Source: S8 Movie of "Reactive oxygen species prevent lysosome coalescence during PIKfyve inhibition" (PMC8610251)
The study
The authors expose cultured cells to agents that raise reactive oxygen species, including hydrogen peroxide, rotenone, CDNB and MCB, and test what this does to lysosomes: their size, number and movement, and their response to blocking the lipid kinase PIKfyve.

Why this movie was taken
It is one of a set of live recordings used to measure lysosome motility. This one shows human retinal pigment epithelial (RPE) cells treated with 1 mM hydrogen peroxide for 40 min; a companion movie shows vehicle-treated cells. Lysosomes, a term the authors use to include late endosomes, were loaded beforehand with the fluid-phase dye Lucifer yellow and appear white on black. Single panel, one mid-cell confocal plane, one frame about every 8 s; the printed clock runs from 0 to about 6 min 3 s. Scale bar 10 µm. Thin lines are drawn over the image; they are probably tracks from the Imaris tracking software the authors used, but the caption does not say.

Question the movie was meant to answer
How do lysosomes move, how fast and how far, in RPE cells exposed to hydrogen peroxide?

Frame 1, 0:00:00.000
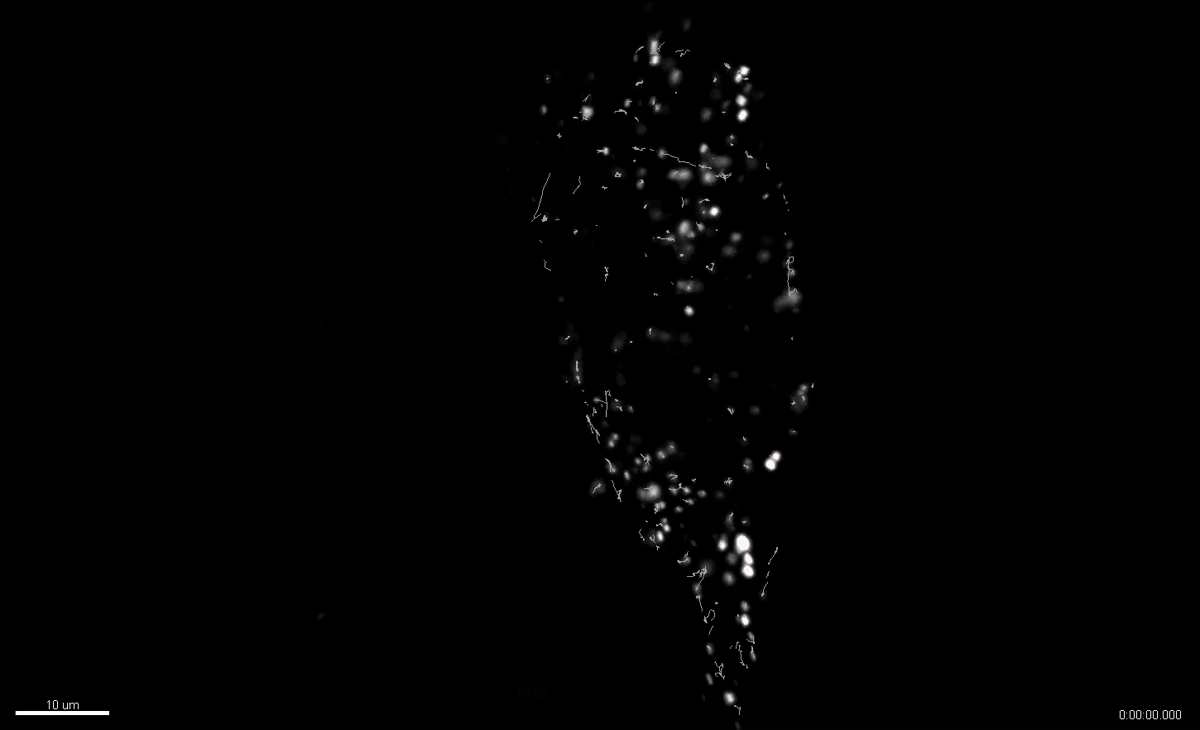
A single retinal pigment epithelial cell, about 75 µm long and tapering at one end, keeps its lysosomes spread along most of its length. The cell took up Lucifer yellow by fluid-phase endocytosis and delivered it to these compartments, so the signal reports lumenal content, not the membrane or the cytoskeleton. The uneven brightness, from faint specks to intense bodies over 1 µm wide, probably reflects different cargo loads and sizes, though organelles outside the focal plane also look dim. The sparsely filled middle of the cell may be where the nucleus excludes them.

In mammalian cells generally, kinesins carry lysosomes outward along microtubules and dynein carries them inward, with pauses and reversals. This traffic lets lysosomes meet, fuse and exchange content. The experiment asks whether it persists after 40 min of peroxide, which could impair motors, microtubules, adaptors or ATP supply.

One still cannot show movement, but the overlaid lines, if they are tracks of the whole recording, forecast it: most are short and tangled, as expected of confined jiggling, while a few run straight for several micrometres, mainly along the cell's edges. That would mean some directed transport survives; judging any slowing needs the vehicle-treated companion.

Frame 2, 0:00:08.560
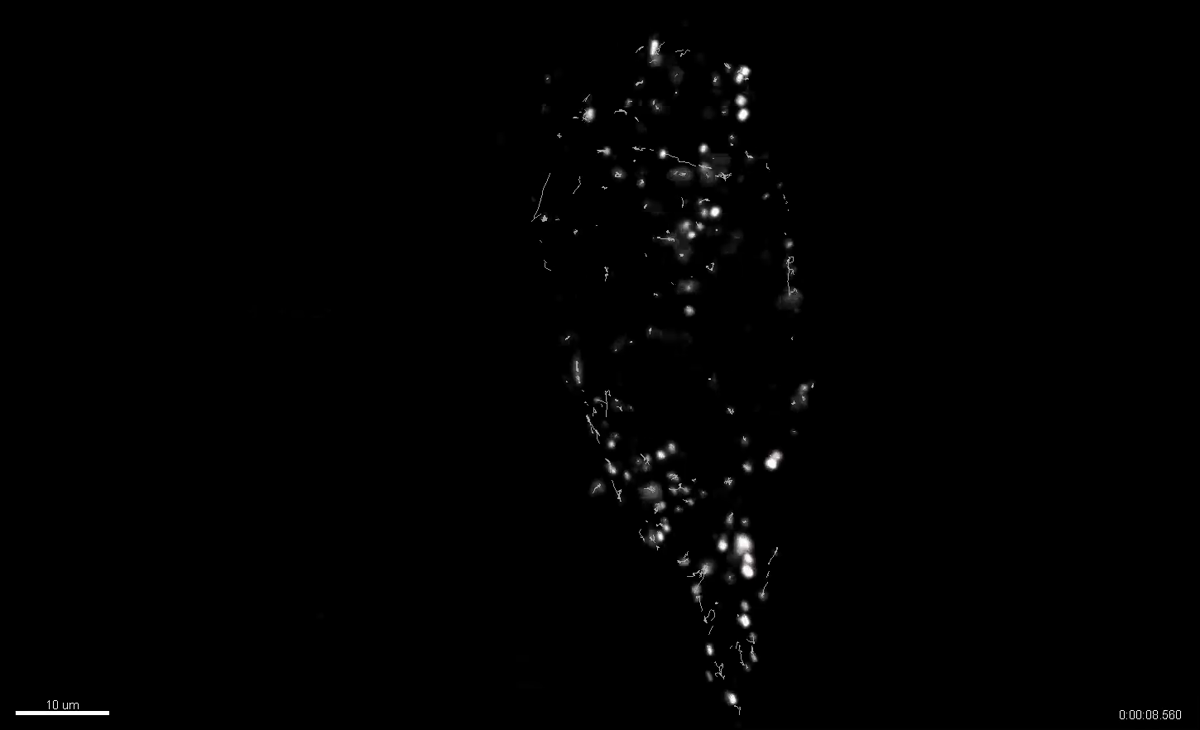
Most lysosomes hold their positions over these 8 seconds. The bright pair near the cell's side, the row along its midline and the chain in the tapering end all stay within a fraction of a micrometre of where they were. In other mammalian cells, a lysosome on an uninterrupted motor-driven run, at roughly 0.5–1 µm/s, would have covered several micrometres, so these organelles are probably paused, tethered or jostling locally. Even the lysosome lying on the long track across the broad end has brightened without advancing. Such pauses also occur in unstressed cells, so they cannot yet be blamed on peroxide.

In the central cluster, a compact lysosome now stands out beside its neighbour, while several hazy bodies nearby fade. Axial movement or a slight focus shift explains this better than fusion, fission or dye loss.

The overlaid lines are unchanged, which supports reading them as whole-recording tracks, so the longer runs probably occur later.

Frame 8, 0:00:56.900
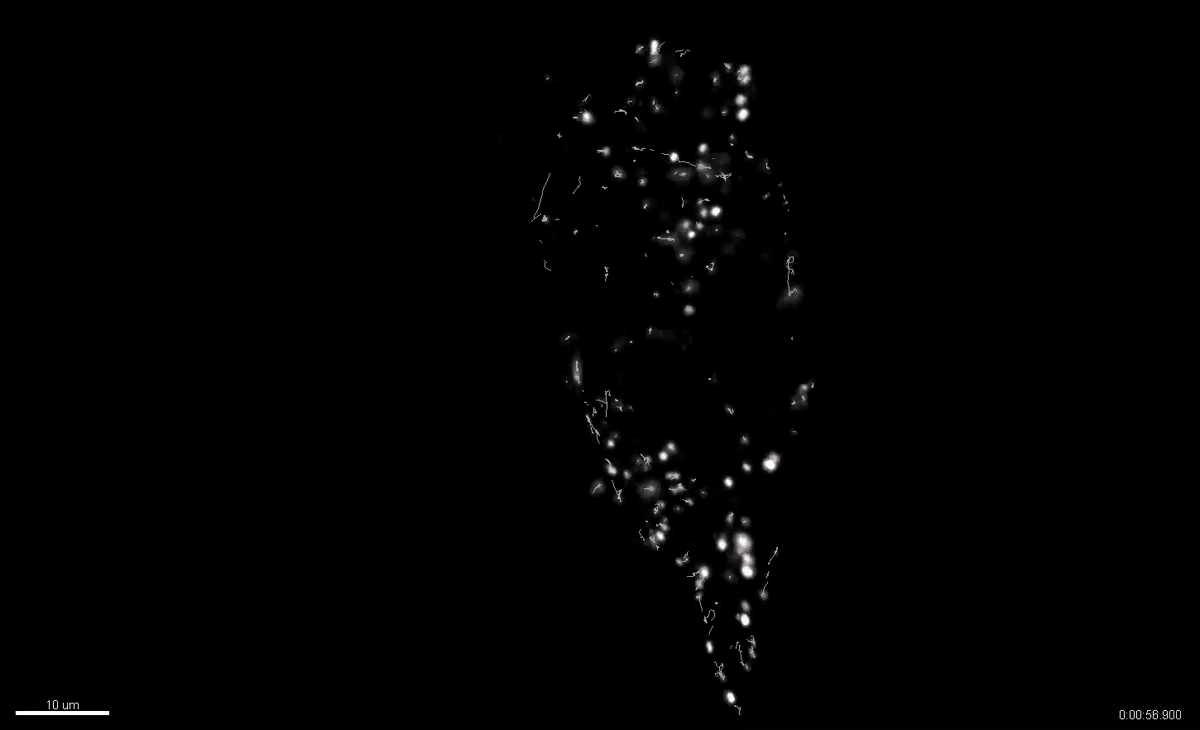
Transport has not stopped, but few organelles use it. Along the flank on the bright pair's side, a small lysosome runs about 2.2 µm toward the broad end between 0:09 and 0:25, near 0.14 µm/s, then drops out of view. It moves straight along the margin while its neighbours jostle, so motors on a microtubule probably carried it. The lysosome on the long track across the broad end creeps more slowly, about 1.4 µm along its drawn path toward the midline cluster (0.025 µm/s). That fits short motor-driven steps broken by pauses, and supports reading these lines as tracks, although frames 8 s apart could hide brief bursts.

Most other lysosomes only jostle. In the bright pair, the smaller partner dims and closes on the larger one until the gap between them is gone; overlap, docking or fusion would all look like this. At the taper's edge, one signal resolves at about 0:41 into two, by fission or by the parting of two adjoining lysosomes.

Between the central cluster and the taper, a faint lysosome brightens midway and stays bright. With no obvious partner delivering dye, movement into focus is likelier than fusion. Whether peroxide causes the general sluggishness remains open.

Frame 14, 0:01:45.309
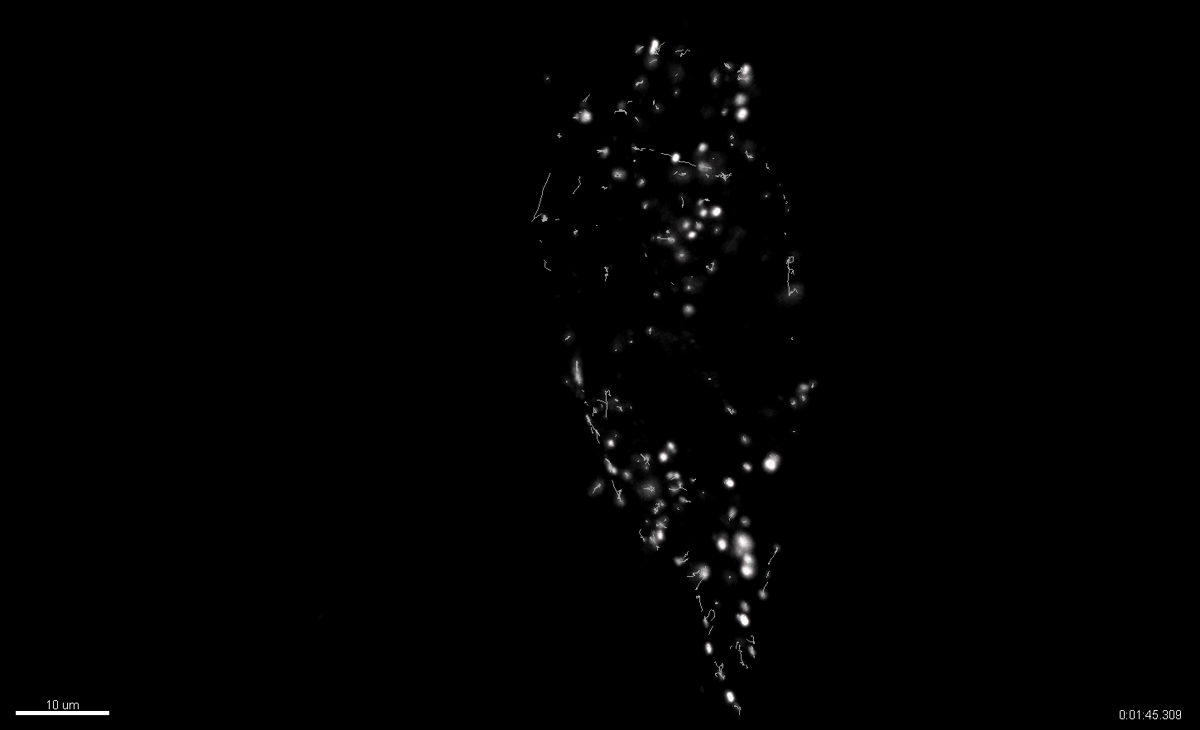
Directed transport continues in the taper. The lower of the two lysosomes that parted at the taper's edge travels about 3.3 µm toward the tip along its drawn line, averaging 0.07 µm/s, while the upper one settles against a larger neighbour. Keeping one direction for 48 s along a track fits motor-driven movement; a loosely tethered organelle would be expected to return.

The lysosome on the long track across the broad end has all but stalled, advancing only about 0.2 µm after covering 1.4 µm in the previous interval. That change of pace supports short steps broken by long pauses rather than a steady slow glide. Its motors may have detached or be held in a tug-of-war, or it may be tethered to a neighbour or the ER; the dye cannot distinguish these.

Nearly all the others only jostle. At the cell's side, a hazy clump looks sharper late in the interval, but the recording refreshes its detail everywhere at that moment, so this says nothing about fission. The large lysosomes in the taper stay side by side without merging into a single body, although brief content exchange between similarly loaded lysosomes would go unseen.

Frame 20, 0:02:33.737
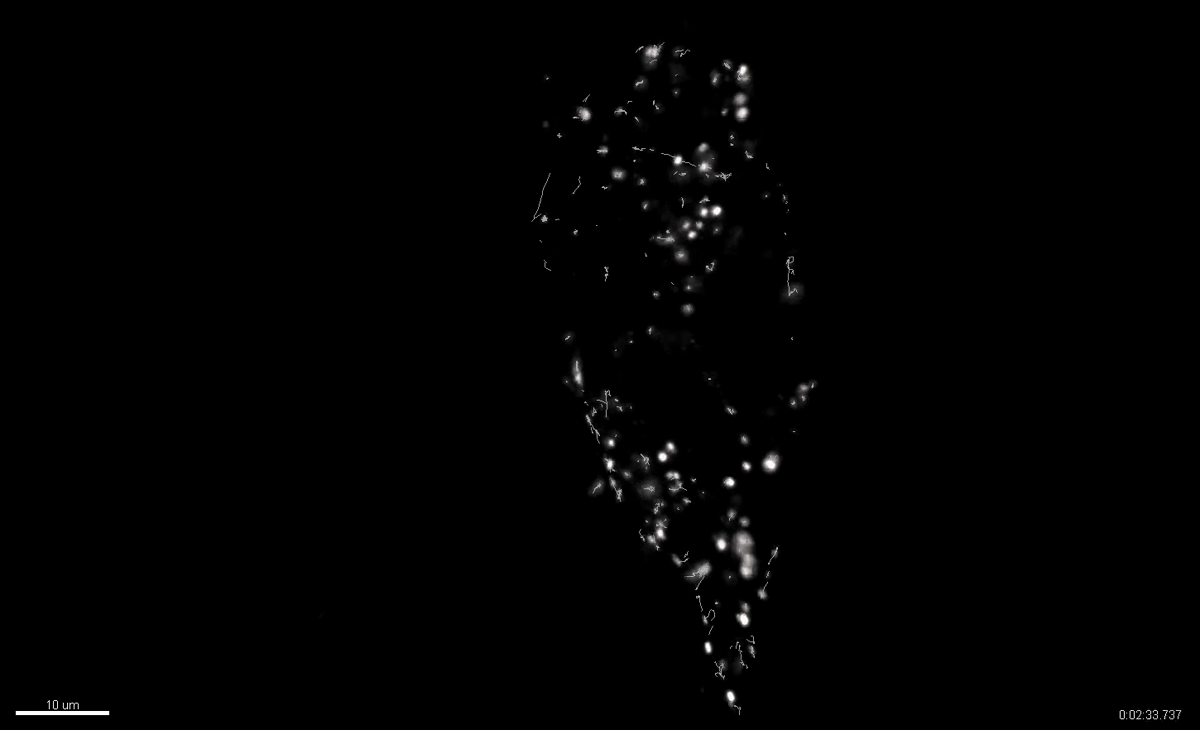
A long directed run begins. On the flank opposite the bright pair, a small lysosome leaves the side of a bright neighbour at about 1:53, heads outward to the cell margin and covers roughly 5.8 µm of path by 2:34. Its fastest 8 s step is 1.8 µm, about 0.22 µm/s, so fast movement survives peroxide in at least this organelle. Motors on microtubules are the likely cause, though the dye does not show them.

Most others remain confined. The lysosome on the long track across the broad end gains only about 0.4 µm in 48 s, so its pause has lasted over a minute and a half. Tethering, crowding or weak motor engagement are all possible. On the taper's margin a second, fainter lysosome starts moving tipward, about half a micrometre along its line.

The stacked large lysosomes in the taper become hazier and dimmer, mostly late in the interval, and the lower two begin to grade into each other. Their close neighbour stays bright, which argues against general bleaching. Axial displacement is the likeliest cause; peroxide-induced membrane leakage is conceivable, but dimming alone cannot show it.

Along the edge just before the taper, an elongated signal gives way late to a compact, brighter lysosome.

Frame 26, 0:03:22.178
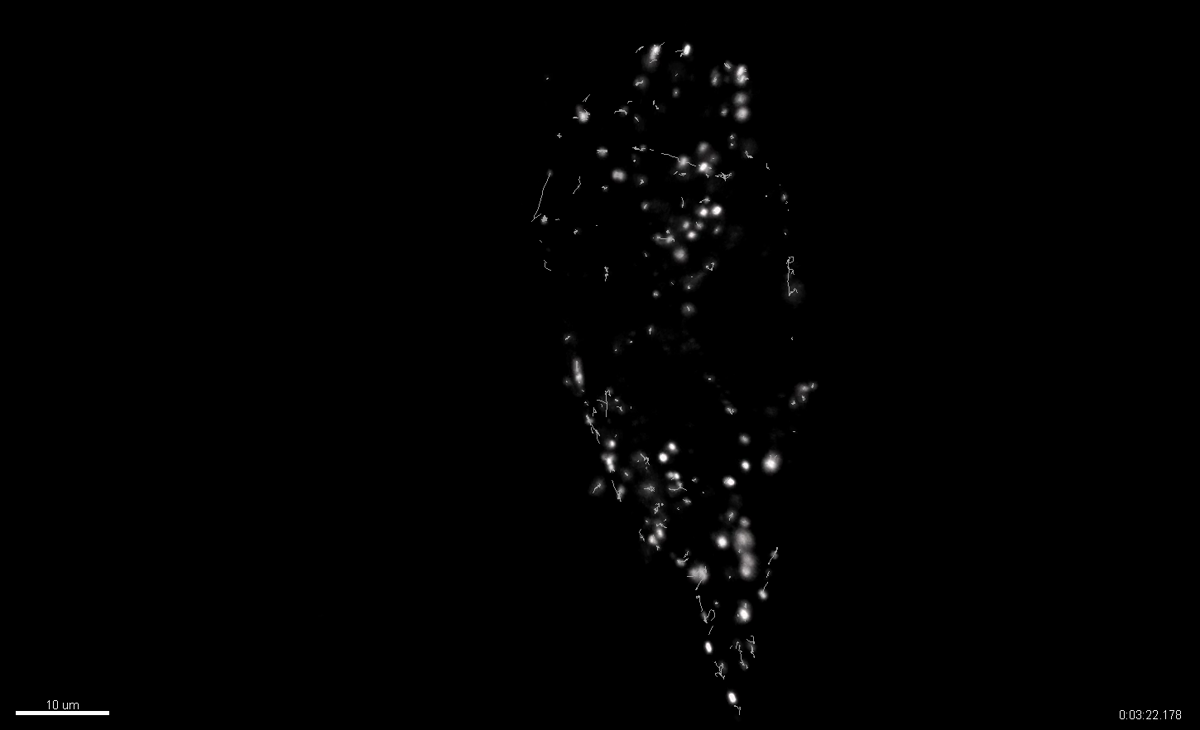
The lysosome running along the flank opposite the bright pair turns and heads down the margin toward the taper, covering about another 5.8 µm of path in 48 s. Its steps vary from frame to frame, up to 1.4 µm in 8 s, and it stays close to the cell edge, as expected of a cargo on a marginal microtubule with changing motor engagement.

Farther down that edge, just before the taper, a small lysosome moves about 1.3 µm in 16 s straight to a brighter one, and by about 2:58 the two form one elongated body that does not separate. Transport has therefore brought two lysosomes into contact; docking, overlap or fusion would look the same in one plane.

Elsewhere movement is slow. The lysosome on the long track across the broad end gains about half a micrometre toward the midline cluster and dims as it nears a brighter neighbour, probably by tilting out of focus. Renewed creeping argues against a permanent anchor and fits intermittent motor engagement or a loose tether.

At the taper's edge, a large elongated signal becomes rounder and hazier; reorientation, overlap or fusion could each do this. The stacked large lysosomes stay hazy, and the lower two dim a little further.

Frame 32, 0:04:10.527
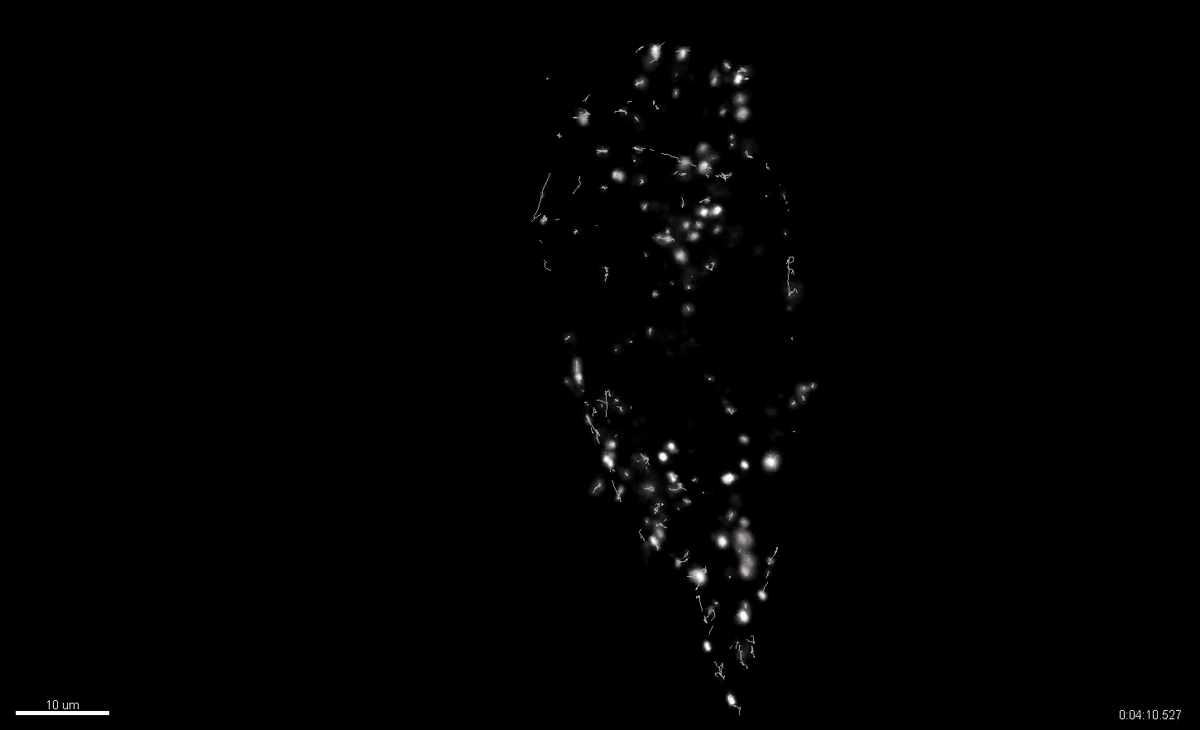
Both flanks now carry moving lysosomes. On the flank opposite the bright pair, the travelling lysosome follows the long drawn line for about 2.6 µm toward the taper, then pauses from about 4:02. On the pair's side, another small lysosome creeps in the same direction past a large hazy one, about 3.5 µm in 48 s, and speeds up to 1.3 µm in the last 8 s. Runs, slowing and pauses along fixed paths fit motors that bind and release microtubules. On the taper's margin, the fainter lysosome creeps another 0.7 µm tipward along its line.

Most lysosomes still only jostle. The one on the long track across the broad end gains less than a quarter of a micrometre. It now lies against the hazy central cluster, where crowding or contact with neighbours could be holding it, though weak motor engagement remains possible.

At the entrance to the taper, a bright, compact lysosome widens sideways about midway and stays wider. A second lysosome has probably come into contact or into focus beside it; stretching or early fission would look similar, and no separation follows.

The large, hazy lysosome at the taper's edge sharpens and brightens without an evident incoming partner, which favours a return toward focus over fusion.

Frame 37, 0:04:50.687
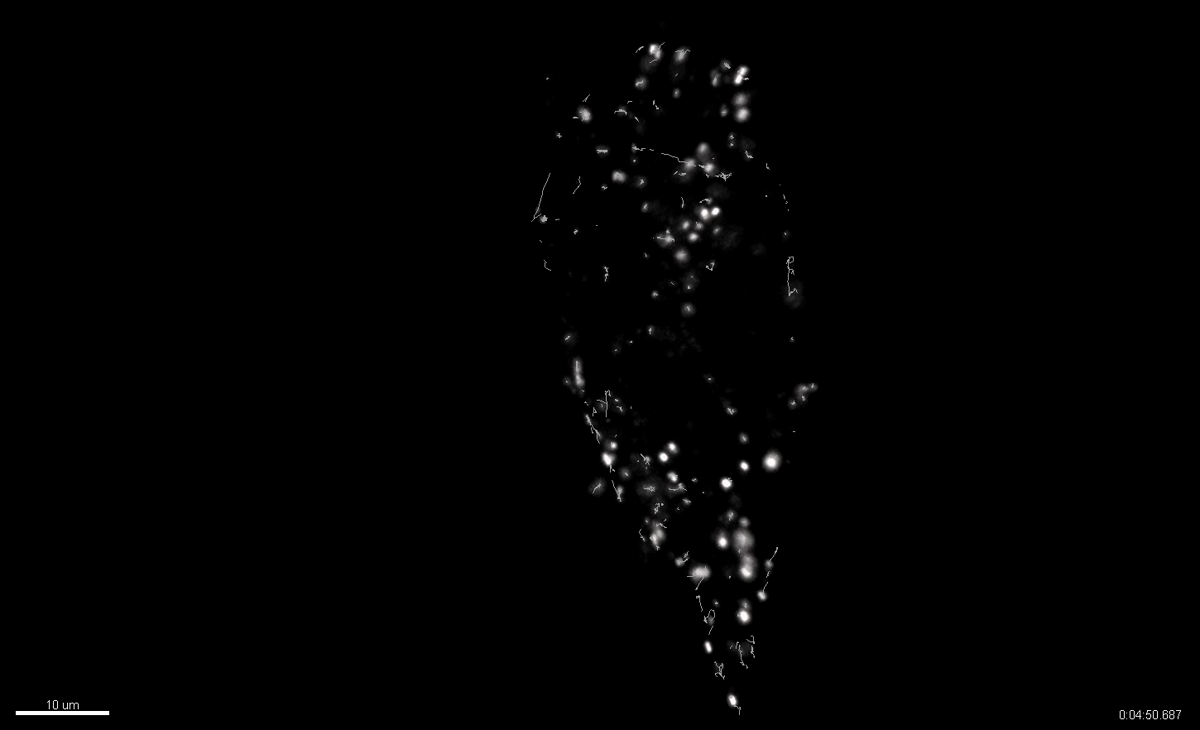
Two flank lysosomes end this interval differently. On the pair's side, the small lysosome runs about 3.4 µm farther toward the taper in the first 24 s, near 0.14 µm/s, then stops. On the opposite flank, the traveller resumes after a pause of about 24 s and gains 1.6 µm along its line. Stopping, waiting and continuing in the same direction suggests motors that detach and rebind without losing their direction.

The widened lysosome at the entrance to the taper has become compact and round again, mostly in the second half of the interval, with a shift of about half a micrometre toward the tip. No separate daughter appears, so early fission loses support. Reorientation of an elongated lysosome, or a neighbour slipping out of focus, fits better; fusion would also give one round body, but a single plane cannot confirm it.

The lysosome on the long track gains about half a micrometre in 40 s, so contact with the central cluster has not locked it in place. The fainter lysosome on the taper's margin adds about 0.45 µm tipward.

At the taper's edge, the large lysosome flattens sideways late on, while the lower of the stacked hazy ones sharpens and brightens, as a shift back toward focus would cause.

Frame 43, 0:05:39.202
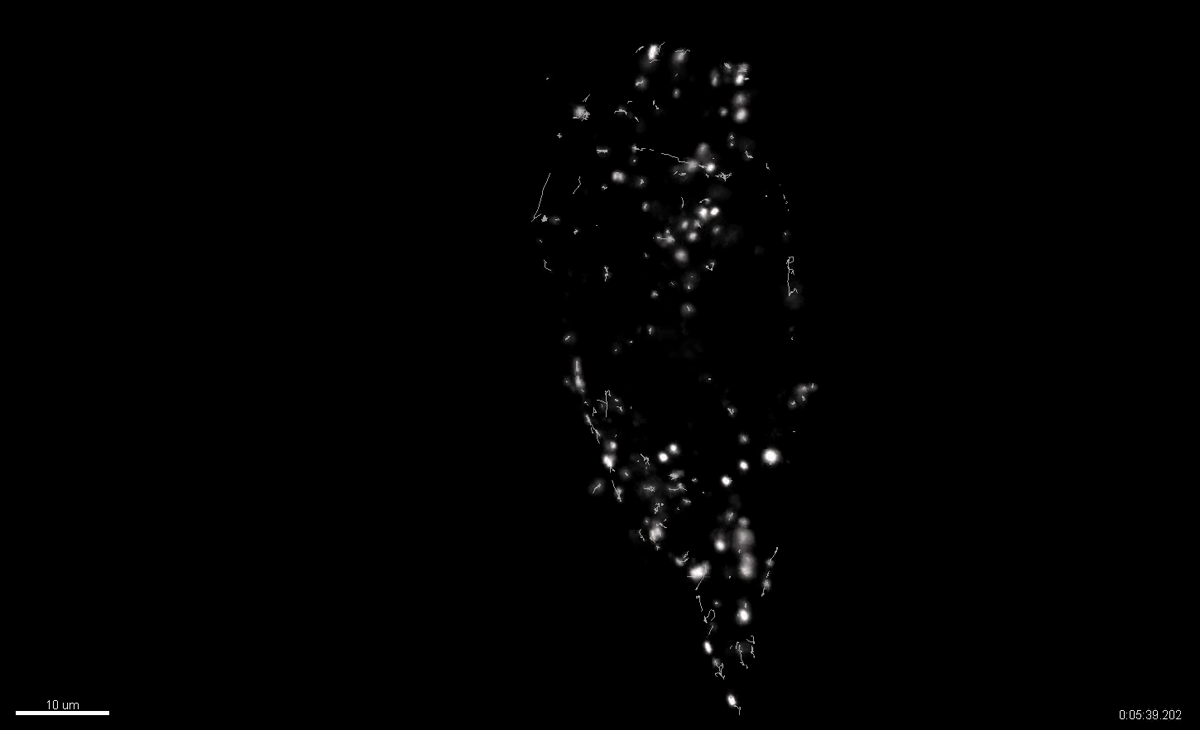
A transported lysosome reverses. The one parked on the flank at the pair's side since about 4:35 turns back toward the broad end and covers about 1.2 µm in the last 16 s. Reversal along the same path is what opposing kinesin and dynein on one cargo would produce. On the opposite flank, the traveller gains a further 1.5 µm to the end of its line by 5:15, then blurs and is lost.

On the taper's margin, the bright lysosome that had rested near the end of its drawn line moves about 1.4 µm away from the tip, mainly in the last 16 s, and dims, so it may also be leaving focus. The fainter lysosome farther along that line, which had been creeping tipward, holds nearly still.

The bright round body that replaced the pair at the cell's side shifts about 0.75 µm toward the broad end without showing two lobes, so it moves as one unit, fused or firmly attached. The lysosome at the taper's entrance wavers by only about 0.3 µm, which is jostling.

The lysosome on the long track is hazy and gains about a third of a micrometre. The stacked lysosomes in the taper dim again by about a tenth, so the earlier brightening did not last.

